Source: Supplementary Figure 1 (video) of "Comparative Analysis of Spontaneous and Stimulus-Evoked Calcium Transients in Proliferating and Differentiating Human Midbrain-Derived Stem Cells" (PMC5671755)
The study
The authors use fluorescent calcium dyes to study cytosolic calcium and how it is regulated in a human ventral mesencephalic (midbrain) stem cell line, hVMbcl-xL, immortalised with v-myc and overexpressing Bcl-XL. They compare proliferating cells with cells differentiating into neurons.

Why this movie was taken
It is the basic recording of differentiating cells; no drug or stimulus is mentioned for it. By the general protocol, cells were differentiated for 10 days as a monolayer on coated glass. They are loaded with Fluo-4 (green, brighter when cytosolic calcium rises). The line was sorted using GFP, so some steady green may not be dye; the paper does not say. The grey-white layer looks like a transmitted-light overlay, but this is not stated. Single panel, Olympus FV1000MPE laser-scanning microscope. Intensity bar 0 to 4095; no scale bar. The printed clock runs from 0 to 5 min 20 s; the stated rate is 0.33 Hz, which does not match the file's 300 frames.

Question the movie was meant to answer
Does cytosolic calcium change over time in differentiating cells without an added stimulus, and if so, in which cells and how?

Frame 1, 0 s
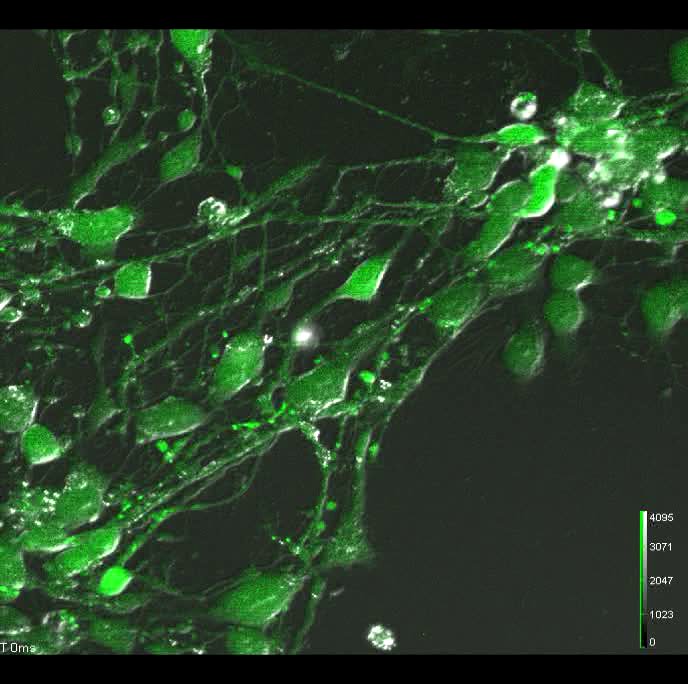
These human midbrain precursors have been taken off proliferation and, after about ten days, are becoming neurons: spindle-shaped and polygonal cell bodies send out long, thin neurites that run together in bundles and link clusters of cells. Some flatter, broader cells may be undifferentiated or glial; shape alone cannot decide.

A resting cell of this kind typically holds cytosolic calcium near 100 nM, pumping it out across the plasma membrane and into the endoplasmic reticulum, while mitochondria buffer larger loads. Opening of voltage-gated or ligand-gated channels, or release from the ER through IP3 or ryanodine receptors, lets calcium rise briefly. In developing neurons, such spontaneous rises can influence neurite growth and gene expression. With no stimulus mentioned, the recording asks whether these cells generate them on their own.

At the start, most somata share a moderate Fluo-4-channel signal, consistent with resting calcium, while a few compact cells and many beads along the neurites are much brighter. Those could hold more calcium, but uneven dye loading, cell thickness or residual GFP would look the same, so only change over time can tell. The beads may be varicosities or fragments of degenerating neurites; the rounded, granular bodies are probably dying cells.

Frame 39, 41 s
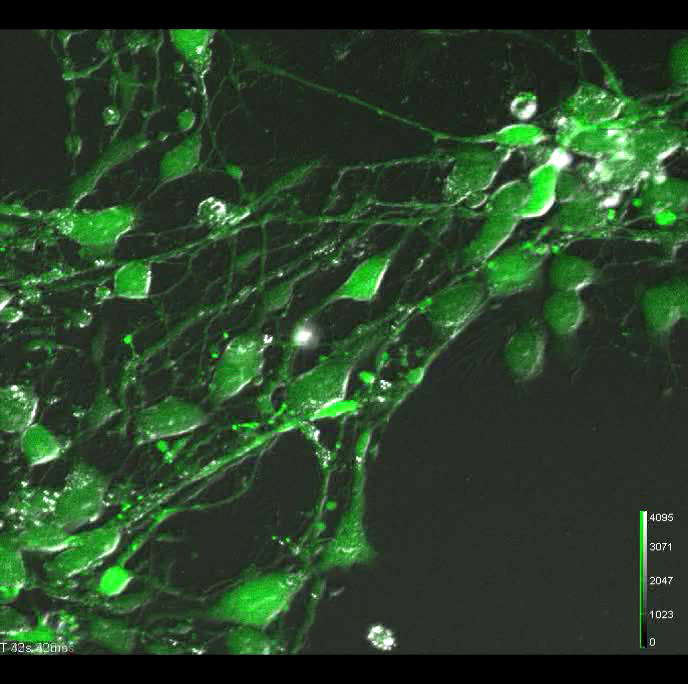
The cells are generating calcium rises on their own, cell by cell rather than as a synchronised network. A thin process along the large polygonal cell at the lower edge of the culture flashes at about 3 s, and the flat body at its far end peaks at about 10 s, so calcium may have risen in the process first. In the elongated cell with the triangular foot, the fine neurite leading into its upper swelling lights up with the swelling at 13 to 16 s; the foot follows more weakly by about 20 s and is still slightly raised at the end. From about 34 s a spindle-shaped soma against the base of the broad polygonal cell lights up. By about 42 s the rise is moving out of it along the long process that leads toward the elongated cell at the lower left.

The brief flashes would suit channel opening during electrical activity; the slower rises, including one building in the large polygonal cell, suit ER release or prolonged entry. Neither source is tested here. The compact cells that were brightest at the start barely change, but they already sit near the top of the display range, so a calcium rise in them could go unseen.

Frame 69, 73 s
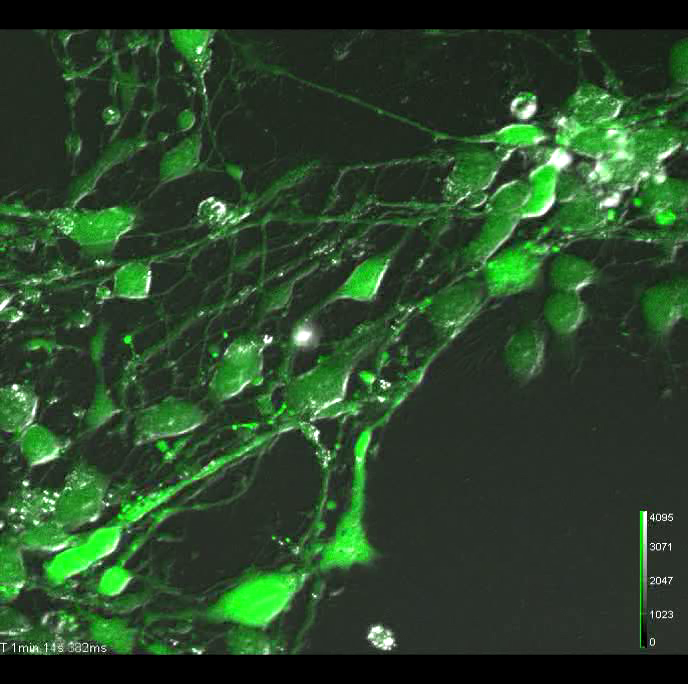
A calcium wave reaches the elongated cell at the lower left and, about 20 s later, calcium sets out back along the same process. The rise that left the spindle-shaped soma crosses the long process between about 37 and 49 s, and the elongated cell begins to brighten as it arrives. The spindle-shaped soma and the process recover by about 58 s, so extrusion and reuptake probably work there, while the elongated cell keeps climbing. At 68 s the stretch of process next to it lights up again, and by 73 s the rise is part-way back. The first wave may have triggered the elongated cell, although one coincidence cannot prove it. A spread over seconds is far slower than an action potential and fits regenerative store release or progressive calcium entry.

The triangular-footed cell falls back near its resting level, then rises again from about 61 s in its upper swelling, reaching the foot by 71 to 74 s, so the order repeats. A swelling farther up its neurite brightened from about 39 s without recruiting the cell promptly. A soma at the edge of the dense cluster stays high from about 45 to 62 s before declining, and one at the lower edge flashes at 58 to 65 s. Most other somata stay steady, so activity remains patchy.

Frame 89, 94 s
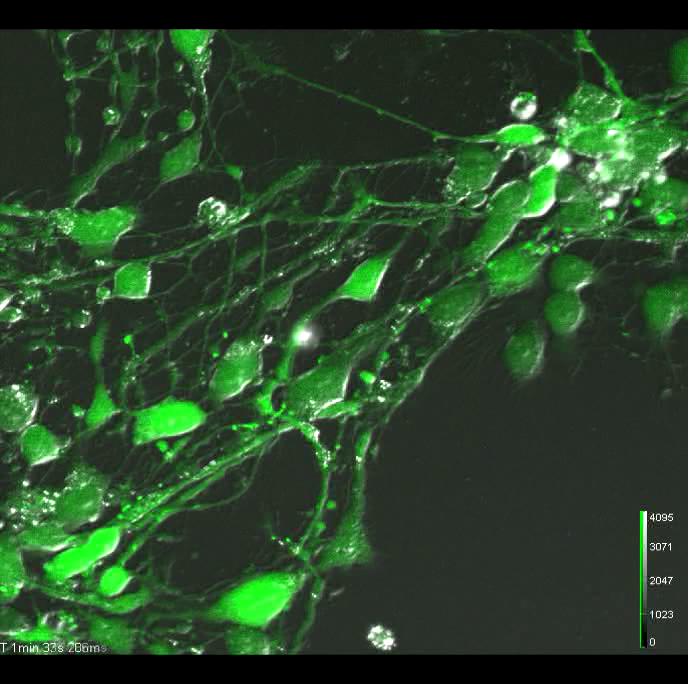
Calcium returns along the long process and spreads into neighbouring processes at its far junction. The rise that left the elongated cell reaches the junction by 84 s, together with the spindle-shaped soma just beyond, so it runs opposite to the first passage. By 87 s the curved process descending from the junction is bright, and by 91 to 94 s so is a process on its other side, as the first ones fade. The same path therefore seems able to conduct both ways. One branched cell could carry this by regenerative store release, or neighbours could pass it on through gap junctions, ATP or transmitter; frames about 3 s apart cannot separate these from staggered independent firing.

The elongated cell stays bright while the process recovers, so its body either clears calcium more slowly or belongs to another cell. A previously quiet oval soma nearby climbs from about 80 s and is strongly raised by 94 s. The triangular-footed cell ends its second transient, returning near baseline, and a process above the dense cluster brightens towards the end.

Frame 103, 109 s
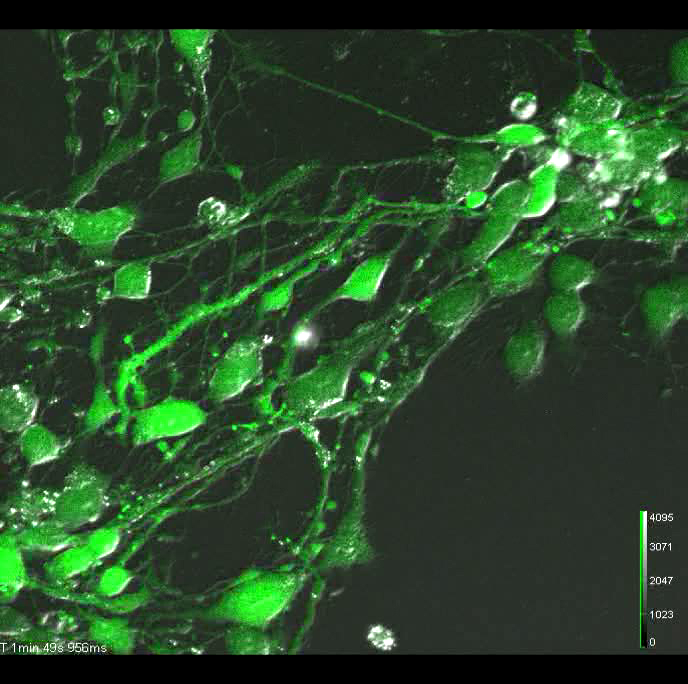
A calcium wave now travels along a single long bent process, the clearest propagation so far. The rise appears near the bend at 94 to 97 s and by 100 s fills the process from the dense cluster to well beyond the bend, so it probably started near the bend and spread both ways. It then moves down the process and by 110 s reaches the forked end, while the stretch near the cluster fades. It covers several soma lengths in roughly ten seconds and stays strong at the far end. Buffered diffusion alone carries calcium only over short distances (PMC6045568), so regenerative ER release, each site triggering the next, fits better; a single action potential would be far faster. Neither was tested. The oval soma beside the fork was already raised before the wave came.

A parallel neurite brightens by 103 s, then a small spindle-shaped soma and a round body by the cluster. Either the signal passes between neighbours or these belong to one branched cell.

The earlier spread also continues: by 97 to 100 s calcium is in the process running up from the junction toward a mid-culture spindle-shaped soma, and in the branched process beside the large polygonal soma. The elongated cell and that large soma decline, so the elongated cell does clear calcium, only slowly. A soma at the left edge rises.

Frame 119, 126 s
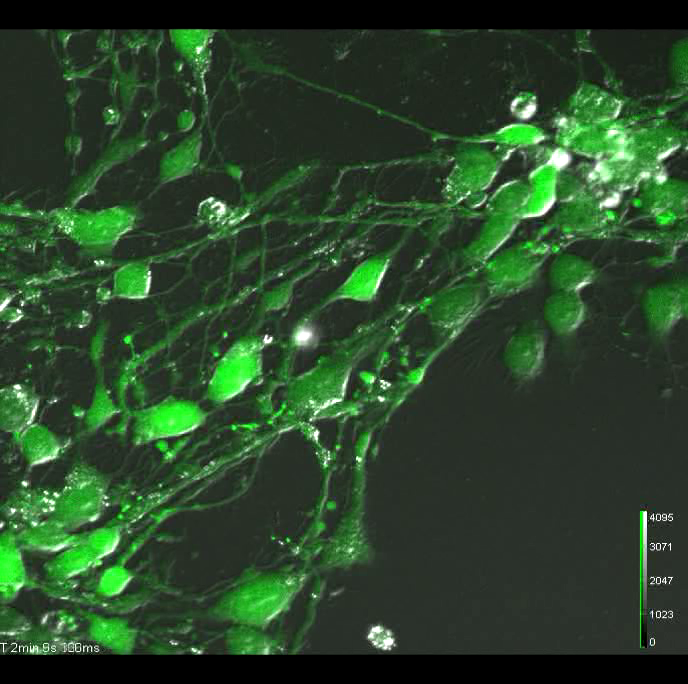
The long process is now clearing its calcium wave, while a separate, slower rise develops in a neighbouring soma. The process loses its Fluo-4 signal first toward the dense cluster and last at the forked end, keeping the order in which it was activated. By the printed clock, it is close to its dim state again about 20 s after the wave passed. The small spindle-shaped soma and the round body by the cluster also recover, so pumps and ER reuptake probably still work throughout this group.

A second oval soma, next to the one beside the fork, climbs gradually from about 110 s and is still bright at the end, with no matching rise in a neurite. Prolonged entry or slow store release would suit this. It could be a delayed response to the wave or independent firing. The oval soma beside the fork cannot show whether the wave reached it, because it had fired shortly before and was already near the top of the display range.

The soma at the lower edge fires again, about a minute after its first flash, and begins to fall. The swelling on the triangular-footed cell's neurite, at the culture's margin, brightens again in the last frames.

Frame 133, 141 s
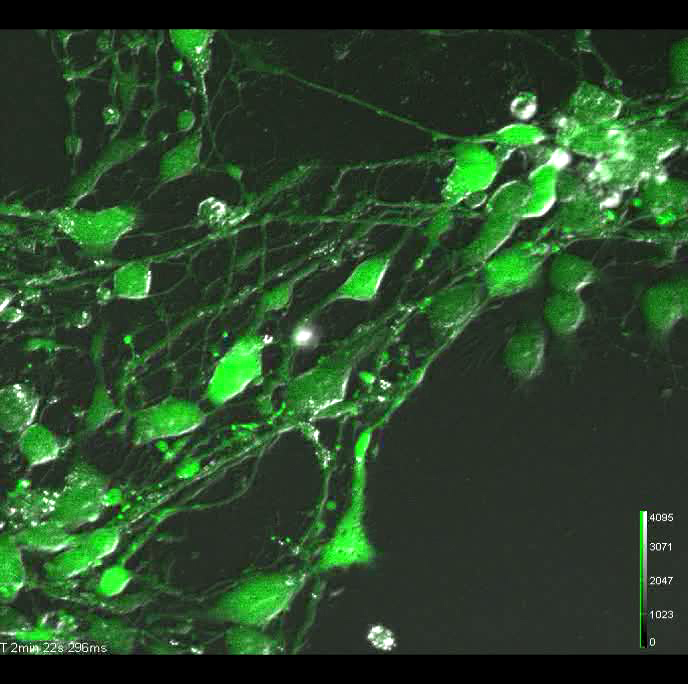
The triangular-footed cell fires a third calcium transient, and this time the rise can be traced farther upstream. The swelling on the marginal neurite, already bright at 2 min 9 s on the printed clock, is followed by the cell's upper swelling and stalk by about 2 min 13 s, then the foot by about 2 min 19 s. The neurite swelling dims as the foot brightens. If the neurite belongs to this cell, calcium travels inward along it. The same swelling also brightened near 40 s without a prompt response in the cell, so its activity does not always get through. The delay of seconds again suggests regenerative store release, and the recurrence suggests stores refill between events; neither was tested.

The second oval soma stays bright, while the oval soma beside the fork is recovering about 40 s after it reached its peak. Near the dense cluster, a rounded, granular soma rises sharply and another beneath it more modestly, while two small swellings along the lower neurite bundle light up within seconds of each other. These nearly coincident rises could reflect local coupling or independent firing. Most other somata stay steady.

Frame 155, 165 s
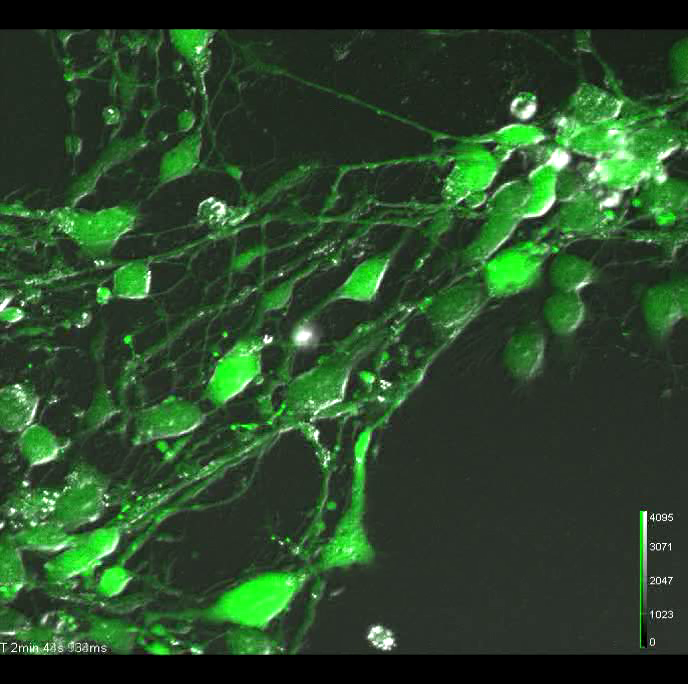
The large polygonal soma at the lower edge is building a slow, sustained calcium rise, while a thin branched process beside it flashes and recovers. The soma is already climbing from about 2 min 22 s on the printed clock, before the process lights up at 2 min 32 to 2 min 36 s. The process is largely dim again by 2 min 42 s, but the soma stays high. This flash therefore cannot have started the soma's rise. The two may be coupled, or belong to one cell with faster clearance in the thin process.

The small spindle-shaped soma in mid-culture and the parallel neurite running toward the dense cluster fire together at about 2 min 26 s, and the round body by the cluster follows 3 to 6 s later. No wave in the long bent process precedes them, so this group can fire without it. The neurite fades first and the soma is most of the way back about 20 s after onset; a thin neurite clears calcium faster because of its high surface-to-volume ratio.

The triangular-footed cell, part-way through recovery, brightens again modestly at about 2 min 42 s in its swelling, stalk and foot. The soma beneath the rounded one stays high, and somata inside the dense cluster brighten at the end.

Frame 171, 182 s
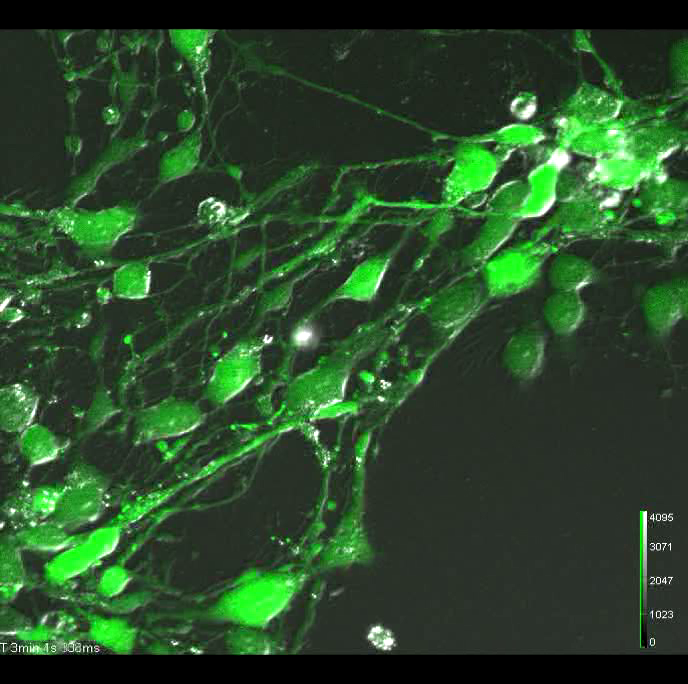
The elongated cell at the lower left and the process next to it are firing again, about 100 s after the process last carried a rise away from this cell. The soma begins to brighten by about 2 min 48 s on the printed clock. The rise fills the soma and most of the process by 2 min 51 s and reaches the spindle-shaped soma beyond the junction by 2 min 55 s. The process then fades while both somata stay bright longer. This is the third passage along the path: the first ran toward the elongated cell, the second and this one away from it. That favours a fixed route, either one branched cell or a stable contact, over chance staggering, but not a fixed direction. This time the spread is faster, and the curved process beyond the junction does not clearly respond, so excitability downstream probably varies.

The process above the dense cluster also flashes again, and the soma at the lower edge lights up a third time and stays high. The large polygonal soma is declining. At the end, the long process with the bend brightens again from the cluster side, possibly starting a second wave.

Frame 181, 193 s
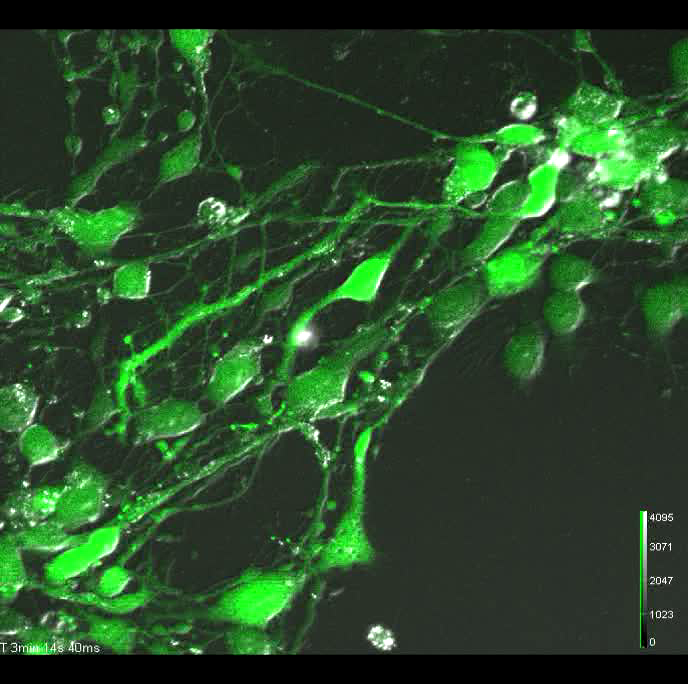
The long process with the bend is carrying a second calcium wave, about 85 s after the first, and again toward the fork. The rise begins in the stretch on the cluster side of the bend at about 3 min 1 s on the printed clock, fills the middle by 3 min 7 s to 3 min 10 s and reaches both fork branches by 3 min 14 s, while the cluster end is already dimming. The first wave appeared nearer the bend, so the starting site need not be fixed, but the similar pace again favours regenerative spread, probably with stores refilling between waves. The oval soma beside the fork, now back at rest, does not respond, so proximity alone does not pass calcium on.

The triangular-footed cell begins another strong transient, nearly a minute after its third. The marginal neurite swelling is bright first and fades as the upper swelling, stalk and then foot rise, which supports the inward route. By contrast, a mid-culture spindle-shaped soma rises before its lower process, so calcium spreads outward there; the same process carried a rise toward that soma at about 97 s.

The elongated cell remains high after its process has recovered, and the spindle-shaped soma at the junction has recovered too.

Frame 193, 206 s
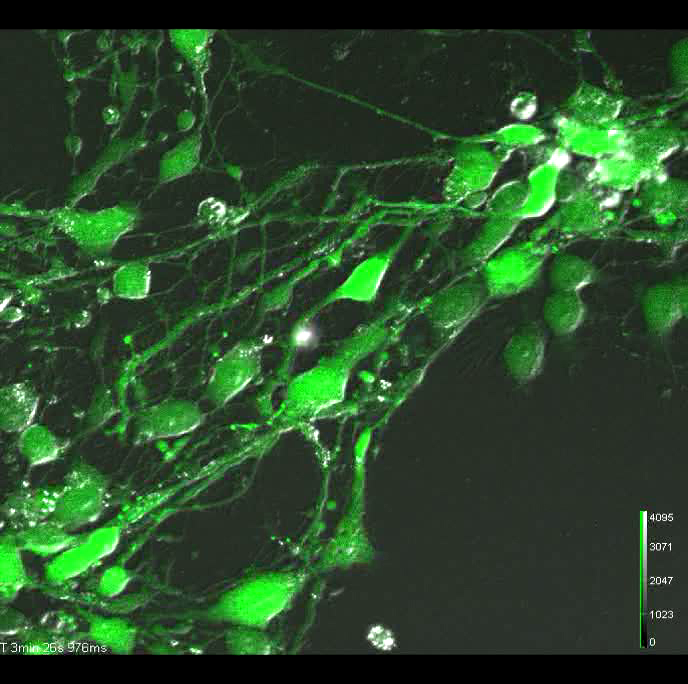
The long process is clearing its second calcium wave while a previously quiet soma fires. Signal falls first toward the dense cluster and last at the fork, as after the first wave, and is much reduced by 3 min 27 s on the printed clock. The parallel neurite near the bend brightens as the wave ends. It also followed the first wave, so the two may be coupled, but it fired without any wave at about 2 min 26 s, so chance timing remains possible.

The broad polygonal soma in mid-culture has been climbing slowly since about 2 min 54 s; between 3 min 24 s and 3 min 27 s it jumps to a strong signal, together with its thick upper process. The scan is too slow to order them. A slow ramp ending in a fast, cell-wide rise suggests a threshold, as when leaking or entering calcium sets off channel opening or a burst of store release.

The mid-culture spindle-shaped soma stays high after its lower process has faded. The triangular-footed cell is recovering in its foot and stalk, while its upper swelling remains brighter. A soma at the left edge and another near the lower edge also rise.

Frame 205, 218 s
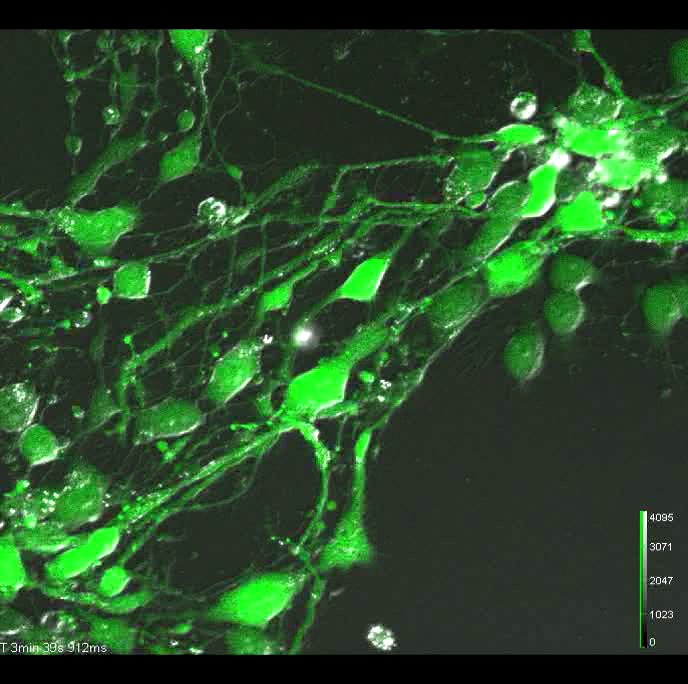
A soma at the lower edge of the dense cluster fires a calcium rise that spreads outward. It starts climbing by about 3 min 33 s on the printed clock and is strongly raised by 3 min 37 s, while the thick process extending away from it brightens clearly only by 3 min 40 s. If the two are continuous, that delay of seconds again fits regenerative store release or progressive entry.

The broad polygonal soma holds its high signal, and a second rise now climbs toward it. The branched process beside the large polygonal soma lights up at 3 min 33 s, the curved process above it from 3 min 36 s, and the upper end of the curved process, at the junction under the broad soma, by 3 min 40 s. About 130 s earlier the curved process was activated from the junction downward, so this route too seems to work in both directions. The junction itself was already raised from about 3 min 30 s, so two sources probably converge there.

The parallel neurite brightened first, at 3 min 27 s; the round body by the cluster and the small spindle-shaped soma follow together by 3 min 30 s, as the long process near the bend brightens again briefly. The triangular foot is rising again before its upper swelling has recovered, and the process above the cluster flares once more.

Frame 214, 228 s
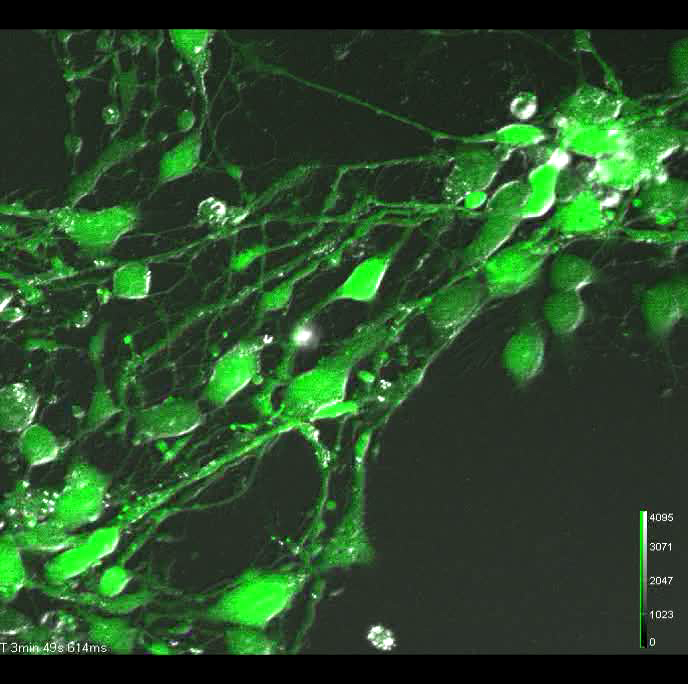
The broad polygonal soma is now clearing its calcium load. Its thick upper process and the curved process below dim first, and the soma follows more slowly, still raised about 25 s after onset. Thin processes have more membrane per volume, so pumps and exchangers probably empty them sooner. The spindle-shaped soma against its base, which started the first spread of the recording, brightens meanwhile, together with the long process toward the elongated cell and the process on the other side of the junction. They rise at about 3 min 43 s on the printed clock, just after the curved process delivered its rise to the junction, which suggests that the junction links these structures. One branched cell or a stable contact would do this.

A granular soma near the lower-left edge begins a new rise by about 3 min 46 s and is strongly raised by 3 min 50 s, while the second oval soma, next to the broad polygonal cell, climbs more gently. A small elongated body in mid-culture lights up as the small spindle-shaped soma recovers. This could be a local relay, but one pairing cannot show it.

At the dense cluster, the outgoing process recovers before its soma, and the round body fires once more. The triangular-footed cell also declines. Activity thus keeps shifting between cells without synchrony.

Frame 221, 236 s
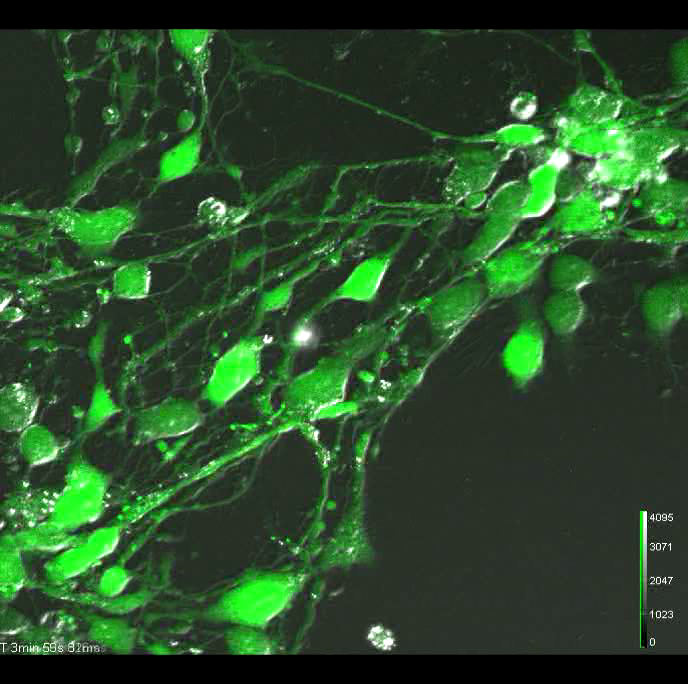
Calcium activity has moved to cells that were quiet moments ago, including one that looks almost isolated. The rounded soma lying outside the main sheet, below the dense cluster, has been climbing since about 3 min 43 s to 3 min 46 s on the printed clock, and the climb accelerates to a strong signal by 3 min 53 s to 3 min 56 s, while the two rounded cells just above it stay dim. No bright neurite is seen leading into it, so this rise is probably cell-autonomous, although a diffusible signal or an out-of-focus contact remains possible. A ramp of about 10 s suits store release or sustained entry better than a single brief burst of channel opening.

A small triangular soma near the fork begins to rise at about the same time, its upper process brightening too, and the spindle-shaped soma near the upper left follows. The second oval soma and the granular soma stay high.

The broad polygonal soma approaches its earlier level, roughly 30 s after onset. The round body by the cluster recovers within about 10 s, so clearance times differ widely between structures.

